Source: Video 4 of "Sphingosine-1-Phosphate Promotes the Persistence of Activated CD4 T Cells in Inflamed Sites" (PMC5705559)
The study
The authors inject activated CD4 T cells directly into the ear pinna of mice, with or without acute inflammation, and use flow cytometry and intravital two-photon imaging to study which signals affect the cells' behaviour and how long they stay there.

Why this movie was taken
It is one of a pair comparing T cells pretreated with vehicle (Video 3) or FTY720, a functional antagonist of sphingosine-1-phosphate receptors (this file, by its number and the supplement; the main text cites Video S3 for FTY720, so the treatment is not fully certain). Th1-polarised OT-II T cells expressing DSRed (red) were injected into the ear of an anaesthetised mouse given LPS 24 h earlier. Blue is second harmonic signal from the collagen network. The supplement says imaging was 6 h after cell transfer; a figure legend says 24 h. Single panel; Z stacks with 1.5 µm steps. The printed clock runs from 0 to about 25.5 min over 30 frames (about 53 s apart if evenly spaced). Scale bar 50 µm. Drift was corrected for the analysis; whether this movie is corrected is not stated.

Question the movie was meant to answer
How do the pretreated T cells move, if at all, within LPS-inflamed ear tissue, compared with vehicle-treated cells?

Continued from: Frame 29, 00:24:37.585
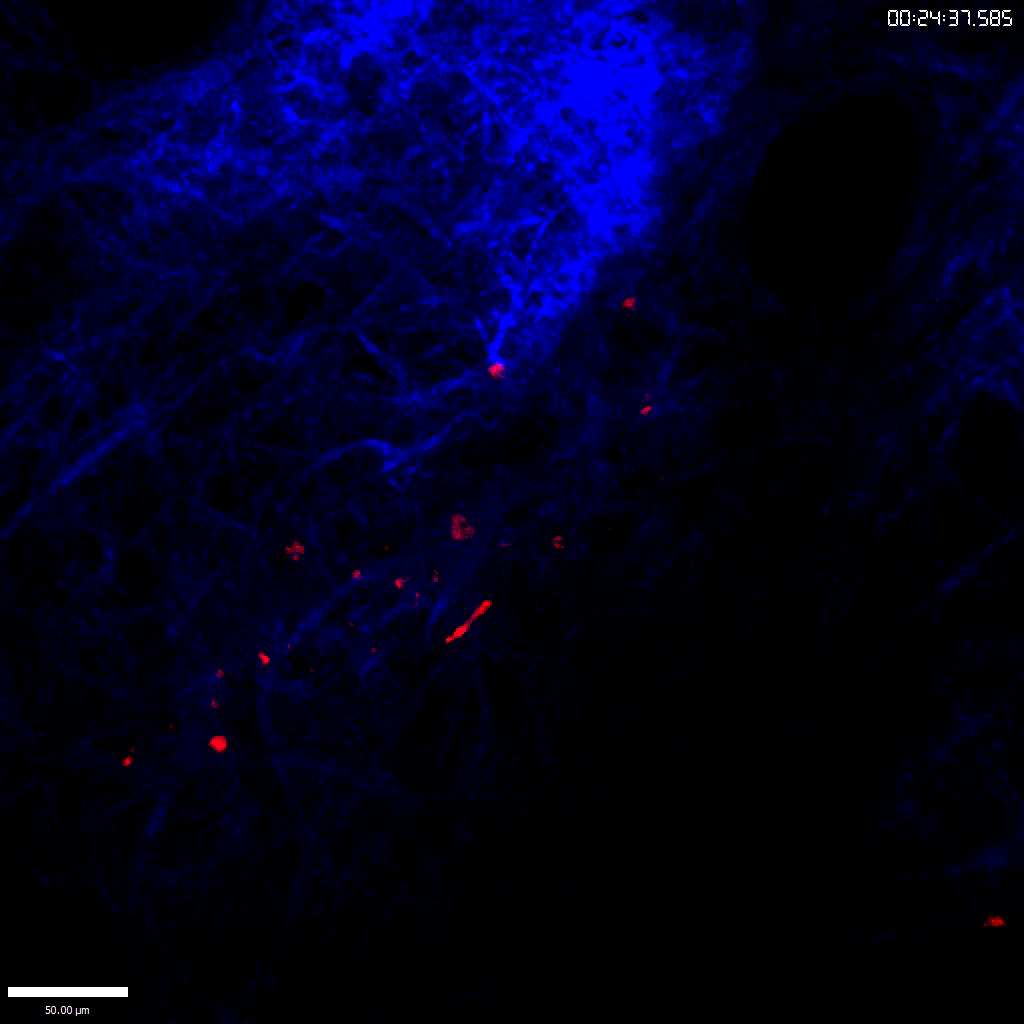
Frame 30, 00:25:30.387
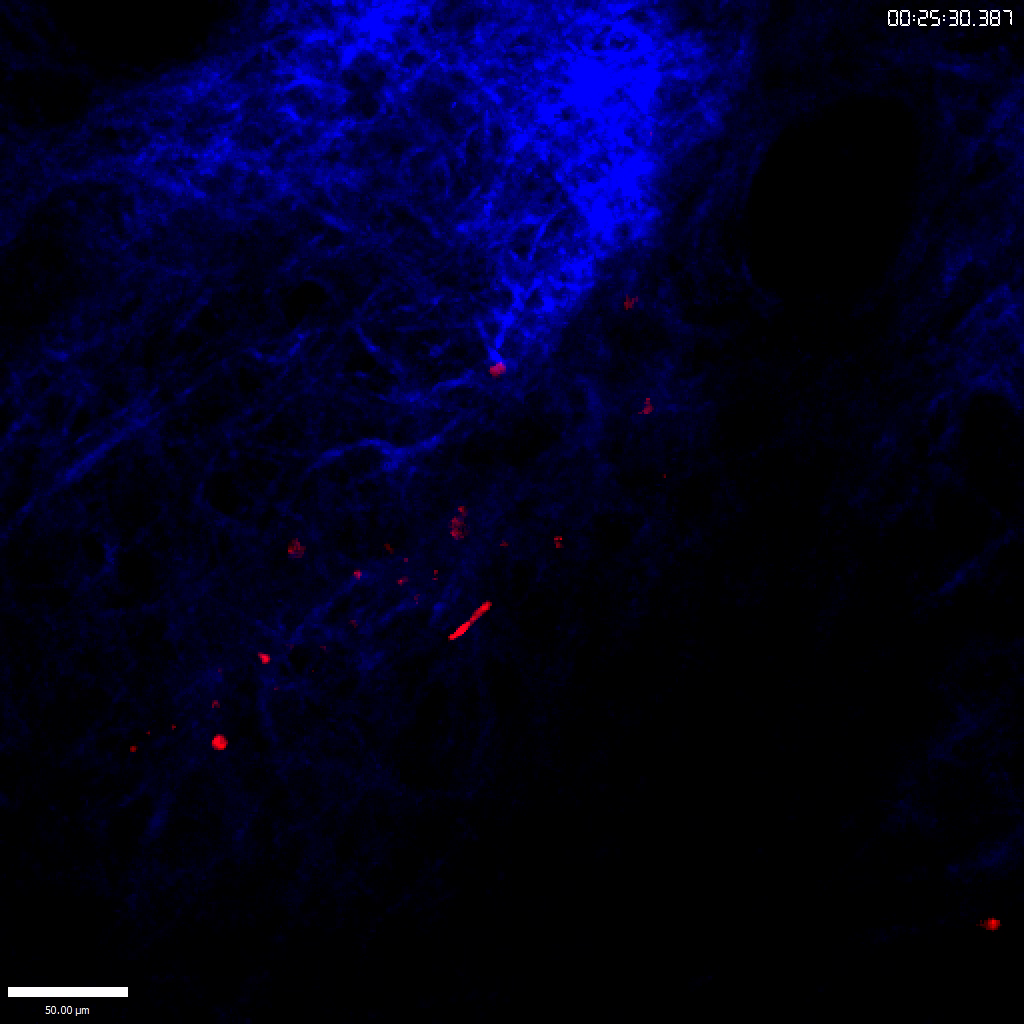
The slow crawler ends the movie almost paused, and only its rear still moves. Over this single 53-second step its tail gains just over 1 µm on its neighbours while its tip does not advance, so the cell shortens from about 24 to 22 µm. That would suit a brief contraction phase, though so small a change is only suggestive.

The fast newcomer's remnant probably advances another 5–6 µm toward the band while shrinking to about 2–3 µm. A faint speck already lay close to its new position, so its identity is uncertain. The upper-band cell narrows and extends a short tip toward the dense collagen, another brief polarisation without clear travel, although general dimming exaggerates the narrowing. The distant new cell stays compact, brightens slightly and shifts about 2 µm further in from the field margin, which suits a cell arriving from beside the imaged field.

The round cells stay put. If these are FTY720-treated cells, the treatment did not abolish crawling in inflamed dermis, but whether it altered speed or the moving fraction requires the vehicle movie.

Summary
Th1 cells placed in LPS-inflamed dermis showed very uneven motility over 25.5 minutes. Most DsRed objects only rode the tissue drift (about 13 µm), including the round cell beside the dense collagen and the dim round cell near the band. The far-end cell strayed about 6 µm and came back.

One cell crawled clearly from about 4 minutes, alternating frontal protrusion with rear retraction, as actin pushing and myosin contraction would produce. After subtracting drift it gained nearly 48 µm net along a path of about 54 µm, so it was persistent; it typically moved at 2–3 µm/min, stretched to about 25 µm, then nearly paused after 24 minutes.

The upper-band cell kept remodelling and crept roughly 17 µm. In the first minutes two small bodies, one mid-band and one along the dense collagen's edge, each moved 13–14 µm at about 5 µm/min. The first faded from view; the second, probably, reappeared and parked. A faster cell, probably a T cell, entered near 15 minutes at 8–9 µm/min, slowed by 21 minutes and probably left the imaged depth. Another probable cell came in from the field margin near 23 minutes. Most small DsRed spots, probably debris, did not travel. Collagen signal and stationary cells dimmed steadily, so slow fading alone says little about the cells.

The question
The movie answers partly. These pretreated T cells can still crawl in inflamed ear tissue: two clearly travel, one creeps, two smaller bodies move briefly, and the other long-lived cells stay. The frames from 7:02 to 21:06 show the main crawler advancing; 15:50 to 21:06 show the faster cell.

The comparison with vehicle is not settled. In Video 3, the same tracking finds about 5 of 15 long-followed cell-sized objects moving more than 20 µm from their start, against one clear and one borderline case of five here. Far more cells are in view there, but these numbers are too small to separate the moving fractions, and the treatment label is uncertain. The movie also cannot show S1P receptor loss, exit into lymphatics, or how LPS itself changes motility.

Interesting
1. The crawler, the creeping cell, the early mid-band cell and the fast newcomer share a rough heading, broadly along the band, where collagen strands run at a similar angle. The collagen-edge body and the late arrival move in other directions, which argues against one field-wide gradient and slightly favours local fibres or the injection track. Confidence is low. Drift-corrected 3D tracks compared with local fibre angle, with and without pertussis toxin to block Gαi-coupled receptors, would separate guidance by chemokine from guidance by matrix.

2. The far-end cell repeatedly loses its protrusions and rounds up, while the crawler stays polarised nearby. This could reflect arrest by contact with an antigen-independent partner, differing adhesion, or early death. The shape difference is clear; the cause is a guess. Calcium and viability reporters, with labelled dendritic cells or macrophages, would test it.

3. Many small DsRed spots stay put near intact cells, suggesting that part of the transferred population died and was engulfed. The mid-band cell that crept off beside a small fixed piece raises another source, fragments left by moving cells. Confidence is moderate to low, since partly captured cells could look alike. Labelled phagocytes and deeper stacks would tell, and would show whether death lowers apparent retention.

